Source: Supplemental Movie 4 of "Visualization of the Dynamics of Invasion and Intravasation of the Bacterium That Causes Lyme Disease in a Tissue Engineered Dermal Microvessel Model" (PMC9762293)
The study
The authors build a perfused vessel of human dermal microvascular endothelial cells in a type I collagen matrix, inject Borrelia burgdorferi into the matrix about 900 µm away to mimic a tick bite, and film how the bacteria move and interact with the vessel.

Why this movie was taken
It is one of several close-up recordings of bacteria at the vessel wall, made 24 or 48 h after inoculation. Endothelial cells carry CellTracker Deep Red (magenta); bacteria (strain B31-A3) express GFP (green) and are typically 10–20 µm long. Single panel, confocal, focused at the vessel's equatorial plane, so the endothelium is cut edge-on, with lumen on one side and collagen matrix on the other; the frames do not label which. A white arrow marks one bacterium; the legend also mentions an orange arrow for a second. One frame per second; printed clock 00:00 to 02:51 (mm:ss). Scale bar 25 µm.

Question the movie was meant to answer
How do individual bacteria behave when they meet the endothelium, and does any cross it, and if so where?

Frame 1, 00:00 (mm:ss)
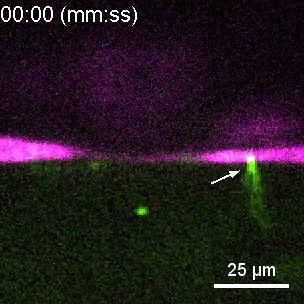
The dermal endothelium is a thin living barrier between flowing medium and collagen, and *Borrelia burgdorferi* must breach it to spread from a bite site through the blood. Its cells, loaded with CellTracker, are cut edge-on: two thick stretches, probably cell bodies around nuclei, are joined by a roughly 40 µm stretch of much thinner cytoplasm. Junctions are unlabelled, so cell borders cannot be placed. The lumen is probably on the side with diffuse CellTracker haze, from labelled cells out of focus on the curving wall or loose in the vessel, and the matrix on the side holding the bacteria.

*Borrelia* is known to swim by rotating flagella enclosed in its periplasm, which bend the whole cell into a travelling wave and can reverse. The movie tests whether such a swimmer, on reaching the wall, is deflected, held or let through, and whether it crosses between or through cells.

At the start, the arrowed bacterium already touches the wall end-on. Its GFP-bright tip overlaps the matrix-facing edge of a thick stretch, while a much fainter profile trails some 22 µm into the matrix; this is either its own body leaving the focal plane or a second bacterium lying behind it. Overlap could mean contact or shallow entry, and no GFP emerges on the far side. A compact GFP spot deeper in the matrix is probably another bacterium cut in cross-section.

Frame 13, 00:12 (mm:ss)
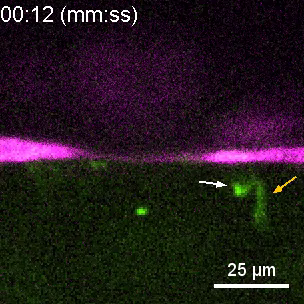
The endothelium has let neither bacterium through: *Borrelia* touches and lets go within seconds. The white-arrowed cell's GFP-bright tip stays on the thick stretch until 00:03 and is off by 00:04. Overlap with the wall returns, more faintly, from 00:05 to 00:08. By 00:06 the white-arrowed cell is a defocused haze a few micrometres to the side, while the tip on the wall runs into a slimmer, elongated body, so most of this second visit is probably made by another bacterium. By 00:12 no GFP overlaps the wall, and none has appeared on the lumen side. Such quick release argues against firm anchoring or deep entry. Reversal of flagellar rotation probably backs the cells off, though bending or tilting out of focus could contribute. The CellTracker-filled wall shows no gap or dent at the contact site.

The arrows now mark the two cells, a compact one about 9 µm from the wall and an elongated one beside it, so the long profile at the start was probably both overlapping. A faint arc still links them, so the image alone cannot exclude one folded cell. The deeper bacterium has not moved, perhaps held in collagen or non-motile.

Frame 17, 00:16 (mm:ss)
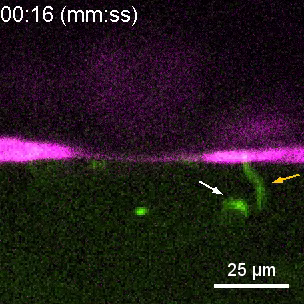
The elongated *Borrelia*, now orange-arrowed, returns to the endothelium while the white-arrowed one backs away, so the two cells act independently at the same patch of wall. The orange-arrowed bacterium glides toward the vessel at roughly 2 µm/s, fastest in the last second; its trailing end advances some 8 µm in 4 s, so this is whole-cell swimming rather than just a bending tip. Its curved body, about 17–19 µm long, probably reflects the flagellar wave or a path through the collagen fibres. By 00:16 its leading tip overlaps the thick CellTracker-filled stretch by a few micrometres. That could be contact, shallow entry or overlap in depth, since no GFP has emerged on the lumen side.

The white-arrowed bacterium retreats to about 14 µm from the wall, switching between compact, elongated and hooked profiles, which probably means it is bending and tilting through the focal plane. From 00:13 a clear gap separates the pair, weakening the idea of one folded cell. The deeper spot stays put.

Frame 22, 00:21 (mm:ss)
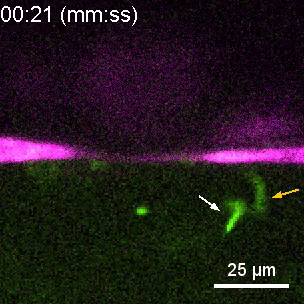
The endothelium turns back the second *Borrelia* too: its brief contact leads to neither anchoring nor passage. The orange-arrowed tip is off the wall by 00:17, touches the matrix-facing edge again at 00:18, then withdraws about 4–6 µm before edging back to within about 3–4 µm by 00:21. Its trailing end hardly shifts, so the visible body shortens. Either the front bends or tilts out of focus, or the cell backs up while its rear leaves the plane; flagellar reversal is possible but not proven. The thick CellTracker-filled stretch shows no lasting mark, and no GFP appears on the lumen side.

The white-arrowed bacterium stays about as far from the wall but keeps reorienting, from hooked to roughly parallel to the wall. By 00:21 its sharply focused end points deeper into the matrix. It may be turning within a collagen pore. The pair nearly merge at 00:19–00:20, so their separateness remains likely rather than certain.

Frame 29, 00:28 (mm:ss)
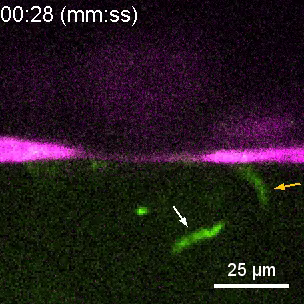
The two *Borrelia* now part: one breaks away into the matrix while the other keeps working at the endothelium. The white-arrowed cell stays in place until about 00:26, its ends shifting and kinking, swings round by 00:27, then moves roughly 10 µm in the next second. By 00:28 it shows about 18 µm of body, its nearer end some 20 µm from the wall. This stall-then-dash probably reflects a swimmer caught in a tight collagen pore until turning aligns it with an open path; release of a transient matrix tether would look similar. The wide gap and two full-length bodies settle that these are separate cells.

The orange-arrowed cell reaches the wall at 00:22, backs off about 3–4 µm, then returns. Both ends shift together, which favours flagellar reversal over bending alone. From 00:24 its faint tip stays at or within 1–2 µm of the thick stretch, longer than before, perhaps weakly held, but without visible entry. The deeper bacterium stays still.

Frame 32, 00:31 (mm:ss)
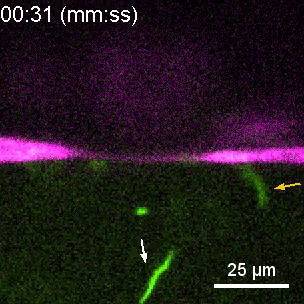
The white-arrowed *Borrelia* swims away from the endothelium in another stop-and-go burst. It creeps about 3 µm/s until 00:30, its leading end bending deeper into the matrix, then covers roughly 14 µm in the next second. Both ends advance together, so the whole cell moves rather than just a tip. By 00:31 its rear lies about where its front was at 00:28, having followed the same bend, and its front reaches the edge of the field. This is probably a flagella-driven swimmer steering through a collagen pore that is narrow at first, then opens; the repeated stall and release fits the earlier trapping idea, though a brief tether remains possible. Its sharper outline suggests it now lies flatter in the focal plane.

The orange-arrowed cell stays put, its faint tip within about 2 µm of the thick endothelial stretch while its far end shifts only 1–2 µm. It may be weakly held or blocked, but no GFP enters or crosses the wall. The deeper bacterium remains still.

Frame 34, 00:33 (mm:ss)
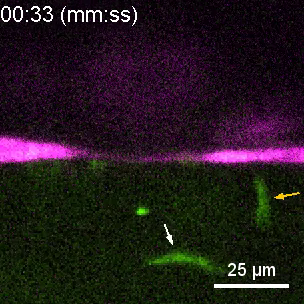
The endothelium loses its second visitor, as both *Borrelia* back up without turning round, the best evidence so far for reversed flagellar drive. The orange-arrowed cell retreats along its own curve: its tip is about 4 µm from the thick stretch by 00:32 and about 5 µm by 00:33, while its far end moves some 6–7 µm deeper into the matrix. This ends roughly 8 s at or near the wall with no visible entry or crossing, so any attachment was probably weak and reversible.

The white-arrowed cell abandons its outward run. By 00:32 its former rear end leads, swinging about 13 µm sideways while its former front pulls back into view, bending the body sharply. By 00:33 it forms a shallow arc roughly parallel to the wall, some 30 µm away. It has probably hit a dead end in the collagen and reversed into another pore, though spontaneous reversal is equally possible. About 25 µm of body now shows, more than I estimated earlier, perhaps partly from motion blur. The deeper bacterium stays still.

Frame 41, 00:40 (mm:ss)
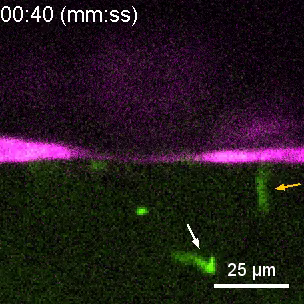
The orange-arrowed *Borrelia* returns to the endothelium along the track it backed out on, so its retreat was not a lasting departure. It hardly moves until 00:35, then advances in small steps, slipping back slightly at 00:39. By 00:40 its faint tip is about 2 µm from the same thick stretch, and its far end has followed by some 4–5 µm, so the whole cell has shifted. It probably shuttles in a narrow collagen channel that leads to this patch; a preferred site on the endothelial cell would look similar. It does not touch or enter the wall.

The white-arrowed cell stops travelling after its reversal. It shortens to a bright, compact 10–12 µm profile by 00:35–00:36, stretches to about 20 µm at 00:39, then hooks at one end by 00:40, its centre moving only a few micrometres back and forth. It is probably folding or tilting through the focal plane while trapped in a pore, as before its earlier dash. The deeper bacterium remains still.

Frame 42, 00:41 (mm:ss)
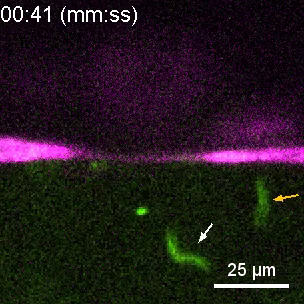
The white-arrowed *Borrelia* ends its stall by threading one end into a path that bends back toward the endothelium. The end away from the hook extends about 8 µm in one second, turning sharply wallward, while the hooked end straightens and draws in. The rear half still lies along the line the cell occupied at 00:40, so the body seems to slide through its own track, as expected of a flagella-driven swimmer guided by a collagen pore. Some of the extension could instead be body tilting into focus, and one second cannot show whether the cell will follow this path. Its nearest end is still about 22 µm from the wall.

The orange-arrowed cell backs off again: both ends shift some 4 µm deeper together, leaving its tip about 5 µm from the thick endothelial stretch. This repeats its earlier retreat without turning round, supporting reversal within a narrow channel and weakening the idea that it was held at the wall. The endothelium shows no mark or crossing, and the deeper bacterium stays still.

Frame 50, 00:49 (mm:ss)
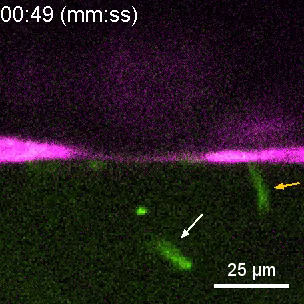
The white-arrowed *Borrelia* gives up its wallward path almost at once. By 00:42 its wallward arm pulls in while the opposite end extends, so the extension was only a brief probe, perhaps ended by reversal in a blocked pore. The body straightens and blurs by 00:46, fades to a short, faint patch at 00:48, then reappears at 00:49 about 17 µm long, sharpest at its deeper end. It most likely tilts or slides out of the focal plane and back, so its collagen pores run in depth too and its movements here are only partly seen.

The orange-arrowed cell keeps shuttling in its curved channel. It edges wallward until 00:46, slips back by 00:48, then both ends advance some 5 µm in one second, leaving its faint tip within 1–2 µm of the same thick stretch. Repeated returns fit matrix guidance, though attraction to that site remains possible. No GFP enters or crosses the wall, and the deeper bacterium stays still.

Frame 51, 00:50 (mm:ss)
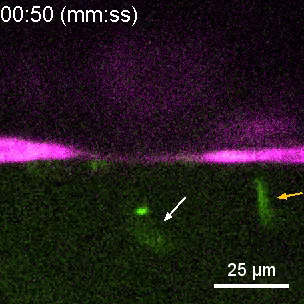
The orange-arrowed *Borrelia* is turned back again within a second of its latest approach, so the endothelium does not capture it. Its tip drops to about 5 µm from the thick stretch and its far end moves some 4 µm deeper, both along the curve it came in on and without turning round. A whole-cell shift this quick strengthens the case for flagellar reversal inside a confining collagen channel, while a brief, weak contact that breaks each time remains possible.

The white-arrowed cell slides about 7 µm roughly along its own long axis, its leading end now close to the stationary bacterium and still some 23 µm from the wall. Its GFP dims along the whole visible body, including the end that was sharp a second ago, so it is probably leaving the focal plane as its path runs in depth.

No GFP enters or crosses the wall. A faint GFP-channel patch under the thin stretch persists, and could be an out-of-focus bacterium or background.

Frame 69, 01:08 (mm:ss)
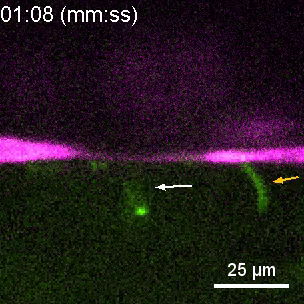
The endothelium is now probed at two places. At the thick stretch, the orange-arrowed *Borrelia* reaches the wall at 00:55 and stays within about 1 µm of it until 00:59. By 00:56 its front half has buckled into an S against the wall, as expected of a swimmer pushing on something that resists, though the flagellar wave could give the same shape. At 00:59 its tip overlaps the CellTracker-filled layer, which could be shallow entry, indentation or overlap in depth. By 01:02 it is back about 5 µm from the wall, and no GFP has reached the lumen side. At 01:08 it touches again some 6 µm along the wall, leaning the other way. This weakens my idea of a narrow channel leading to one patch: the rear seems confined while the front swings and samples several points.

At the thin stretch, the white-arrowed cell, now only a defocused haze, shuttles past the stationary bacterium. Its near end is some 20 µm from the wall at 00:56, but comes within about 1–3 µm at 01:01, 01:04 and 01:07, falling back by several micrometres between. So it is still swimming and reversing, probably in one track that leads to this thin part of the endothelium. Its blur leaves contact uncertain.

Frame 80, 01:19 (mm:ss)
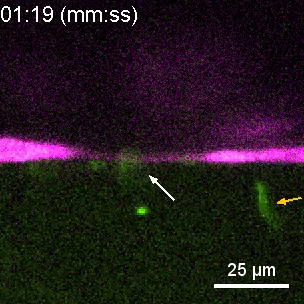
The endothelium is breached, and the breach is reversible: the white-arrowed *Borrelia* pushes through the thin stretch and slips back several times. It first straddles the layer at 01:09 with some 6 µm beyond it, is back in the matrix at 01:10, hooks out again at 01:11, and lies wholly on the matrix side at 01:12. It emerges once more at 01:13, and by 01:14 about 20 µm of body lies 5–6 µm beyond the layer, one end curving down to the crossing site. It straddles again at 01:15, lies beyond at 01:16–01:17, and is a blurred clump on the wall by 01:18–01:19. Each transit takes 1–2 s, so an opening already exists or yields easily. In mouse venules, *Borrelia* leaving the blood also moves back and forth rapidly while partly through the wall, attributed to a held middle or rear (PMC2408724).

All passages use one spot, about 17 and 21 µm from the two thick cell bodies and near the thinnest CellTracker signal. A junction is therefore likely, but passage through cells is also reported (PMC11792520). The emerging part always bends the same way along the wall, as flow would bend it. No lasting gap shows.

The orange-arrowed cell withdraws to about 7 µm from the thick stretch without crossing.

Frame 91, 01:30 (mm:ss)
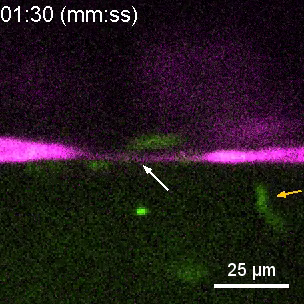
The endothelium lets the white-arrowed *Borrelia* through again, and this time it stays across longer. The cell partly emerges at 01:20, is back on the thin stretch at 01:21, and from 01:22 most of its body lies on the presumed lumen side, about 19 µm long and roughly 5 µm from the layer. One end repeatedly curves down to the same crossing site. At 01:28 that end reaches the wall again, and at 01:29 the visible body shrinks to a compact, bright clump beside the site before stretching out at 01:30. It has probably started back through the opening and then re-emerged, though folding or tilting through the focal plane would look similar. Reuse of one spot supports a persistent or easily reopened path, probably a junction, though the thin CellTracker layer shows no clear hole. The near-return suggests the rear is still lodged or adhering, so full release is unproven.

The orange-arrowed cell touches down to within about 1–2 µm of the thick stretch at 01:22 and 01:26, then backs off to about 8 µm without crossing. Another *Borrelia* appears some 35 µm deep in the matrix at 01:28 and blurs by 01:30, probably swimming through the focal plane.

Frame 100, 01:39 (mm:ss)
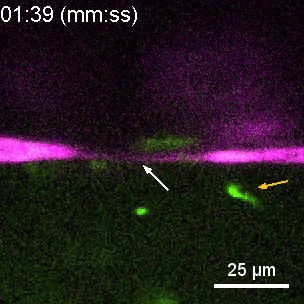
The white-arrowed *Borrelia* remains across the endothelium, with no further return into the matrix. It stays about 5 µm from the thin stretch on the presumed lumen side, roughly 19 µm long and parallel to the wall. It slides only 3–4 µm along the wall, with small back-and-forth shifts of its ends, and shows no obvious dip into the crossing site. This suggests passage is more complete than before, but a rear end lodged outside the focal plane, or adhesion to the luminal surface, could still be holding it. Rapid flow would be expected to sweep away a free cell.

The orange-arrowed cell drops about 2 µm deeper by 01:32, then its nearer end swings some 6 µm along the wall in one second. It folds to a short profile by 01:36 and stretches again by 01:39, about 7–8 µm from the thick stretch. Its rear has now moved some 10 µm too, so the confinement I proposed for it was at most temporary; a new collagen pore is likely. It makes no contact.

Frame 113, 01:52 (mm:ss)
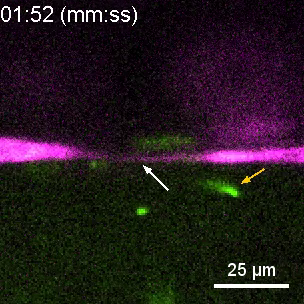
The white-arrowed *Borrelia* appears to be held on the far side of the endothelium: over these 13 s it makes no net progress, still about 20 µm long and 5 µm from the thin stretch. Its rear end stays within about 2–3 µm of the crossing site while both ends jitter by a micrometre or so. It has not dipped back into the wall since 01:29, a contrast with its earlier 1–2 s transits. An out-of-focus CellTracker-labelled body, probably a loose endothelial cell, drifts past on the lumen side at about 0.6 µm/s, in the direction the bacterium points. Medium near the wall is therefore probably moving that way, which favours a tethered or lodged rear over a cell that has merely stalled. In mouse venules, held *Borrelia* lie along the flow with the firmly attached end upstream (PMC2408724). No tether is resolved here, and the crossing site shows no CellTracker gap.

The orange-arrowed cell keeps searching the matrix. It backs some 4–6 µm deeper by 01:41, edges back until its front bends wallward by 01:50, about 5 µm short of contact, then moves roughly 8 µm along the wall by 01:52. Both ends shift, so it swims, probably guided by collagen; one move does not show attraction to the crossing site.

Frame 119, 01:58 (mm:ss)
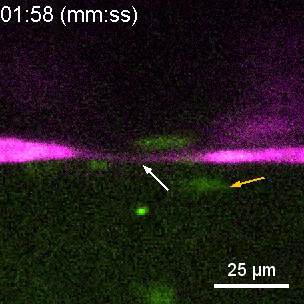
Flow in the vessel becomes easier to infer: the out-of-focus CellTracker-labelled body on the lumen side speeds up, its trailing edge moving some 25 µm in 6 s toward the thick stretch. Such a run fits a loosely attached or rolling cell coming free in moving medium. The white-arrowed *Borrelia* does not go with it. It stays across the endothelium, about 19 µm long and 5 µm from the thin layer, with its rear end still near the crossing site. About 25 s without net progress while another object is carried past supports adhesion or a lodged rear, though the two may lie at different depths and meet different flow.

The orange-arrowed cell repeats its stall-then-slip pattern in the matrix. Its sharp rear end barely moves until 01:56. By 01:58 the visible body has slid roughly 4–5 µm along its own axis toward the thin endothelial stretch, still about 8 µm from the wall. The rear dims as it goes while the stationary bacterium stays sharp, so the cell is probably following a collagen pore out of the focal plane. Release from a brief matrix attachment would also fit. The slide runs alongside the wall rather than into it, so it is weak evidence for attraction to the crossing site. No further crossing is visible.

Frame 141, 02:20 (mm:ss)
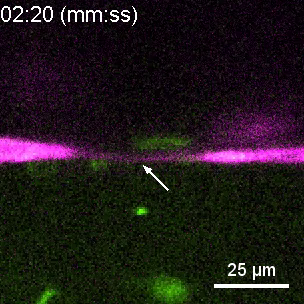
The white-arrowed *Borrelia* remains on the presumed lumen side of the endothelium, now about 51 s after its last dip toward the wall at 01:29. It is still about 19 µm long, parallel to the thin stretch and 5 µm from it, with no net progress. The drifting CellTracker-labelled body has left the field by 02:00, whereas the bacterium keeps its rear end near the crossing site, so adhesion or a lodged rear is likelier than simple stalling. The thin CellTracker layer shows no gap, suggesting that any opening is narrow or resealed.

The orange-arrowed cell disappears from the matrix by 02:02. The stationary bacterium stays sharp, so it probably swam out of the focal plane, continuing its earlier dimming; no crossing is seen, but one outside the plane cannot be excluded.

Deeper in the collagen, a defocused bacterium moves about 8 µm wallward by 02:05 and back by 02:09, brightening by 02:20. A sharper one enters by 02:16, some 45 µm from the wall, so motile bacteria still populate the matrix.

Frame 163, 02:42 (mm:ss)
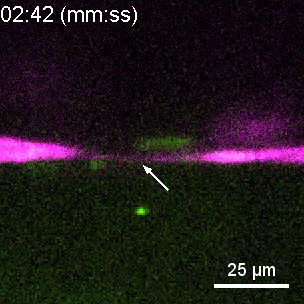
The white-arrowed *Borrelia* stays on the presumed lumen side of the endothelium, now about 73 s after its last dip toward the wall. It remains some 19 µm long and 5 µm from the thin stretch; small changes at its ends and in brightness reverse within seconds and bring no net movement. This contrasts with its earlier 1–2 s transits, and its rear end still lies near the crossing site, so adhesion there or a lodged rear remains likely. The focal plane may miss the holding point, and a stalled cell in slow-moving fluid is not fully excluded.

In the matrix, bacteria pass through the focal plane without approaching the wall. A sharp one near the edge of the field is absent at 02:24, shows about 12 µm of body at 02:27 and is gone by 02:31. Defocused GFP fades by 02:31, returns as two patches 35–45 µm deep at 02:35, then vanishes, probably from swimming in depth. The stationary bacterium keeps its sharpness, so focus drift does not explain these losses. The orange-arrowed cell does not recognisably return, and no new crossing appears.

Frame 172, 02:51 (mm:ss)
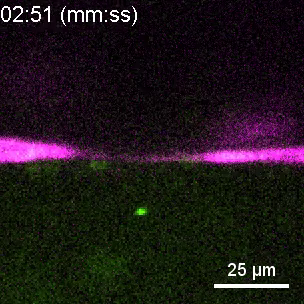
The white-arrowed *Borrelia* leaves the endothelium abruptly, and its departure is just caught. It still lies parallel to the thin stretch at 02:44, 75 s after its last dip toward the wall. At 02:45 its place nearest the crossing site is empty, and a faint GFP streak, longer than the cell, runs along the lumen side at the same height above the wall, reaching some 20 µm beyond its former front. The streak points the way the body had pointed and is gone by 02:46. It is probably the cell blurred by fast motion, swept off by flow once an adhesive tether failed or its rear slipped free of the opening. Swimming away is a weaker alternative, because sudden release after a long hold, in the direction the loose CellTracker-labelled body had drifted, fits flow better. Return to the matrix is unlikely, since no GFP appears at the matrix side of the crossing site.

The thin CellTracker layer stays continuous, so passage leaves no visible damage. The stationary bacterium stays sharp, excluding focus drift. Defocused GFP some 35 µm deep at 02:46 and 02:51 probably marks other matrix bacteria; none makes a new crossing.

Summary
The dermal endothelium separates flowing medium from collagen, and *Borrelia burgdorferi* reaches it by swimming, probably with flagellar drive that can reverse. Two bacteria probe the thick, CellTracker-rich stretch. The white-arrowed one touches it from 00:00 to 00:03, then leaves in stall-and-dash bursts, reaching the edge of the field at 00:31. The orange-arrowed one approaches repeatedly, backing off along its own track without turning. It presses on the wall at 00:55–00:59 and touches at 01:08, never visibly crosses, and is lost from the focal plane by 02:02. The white-arrowed cell blurs around 00:50 and shuttles up to the thin stretch from 01:01. From 01:09 to 01:21 it pushes through and slips back several times. From 01:22 it lies mostly beyond the wall, nearly returns at 01:29, then holds still until 02:44. At 02:45 only a faint streak runs along the lumen side, so flow has probably swept it off. The CellTracker layer shows no lasting hole, so any opening is narrow or reseals.

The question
The movie largely answers. *Borrelia* touches, retreats and probes again, and contacts with the thick stretch all fail (00:00–00:33, 00:55–01:08). One bacterium very probably crosses at the thin stretch, about 17 and 21 µm from the two thick cell bodies. The best evidence is 01:09–01:22, then 01:39 beyond the layer, then the streak at 02:45. A junction is likely there but unlabelled; earlier work supports junctional (PMC2408724) and transcellular (PMC11792520) routes. The lumen side is inferred, but a loose CellTracker-labelled body drifts through it and leaves by 02:00, as expected of open medium. The bacterium is blurred, so a path above or below the equator is not fully excluded. Entry into flow is probable, seen in a single frame.

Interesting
1. Crossing looks fast and reversible, but release slow: transits take 1–2 s, while the bacterium then holds about 75 s with its rear end near the crossing site and its body pointing the way the loose body drifts. An adhesive tether or lodged rear could hold it against flow. The hold is clear, its cause uncertain. Adhesin mutants, changed flow and rapid z-stacks would test it.

2. The same spot serves at least five passages within about 3 µm without a visible CellTracker gap, so endothelium may contain reusable weak points. I am fairly sure of site reuse, less sure that it is a junction. Live VE-cadherin labelling would place it, and a dextran tracer would reveal local leakage.

3. Bacteria reverse without turning, and stall before dashes of 10–14 µm in a second. Collagen pores may trap them until reversal or bending finds an exit. Reversal is well supported for both cells, since the white-arrowed one also passes back and forth through the wall; pore trapping is a guess. Imaging collagen fibres together with bacteria, varying gel density and adding motility mutants would test it.

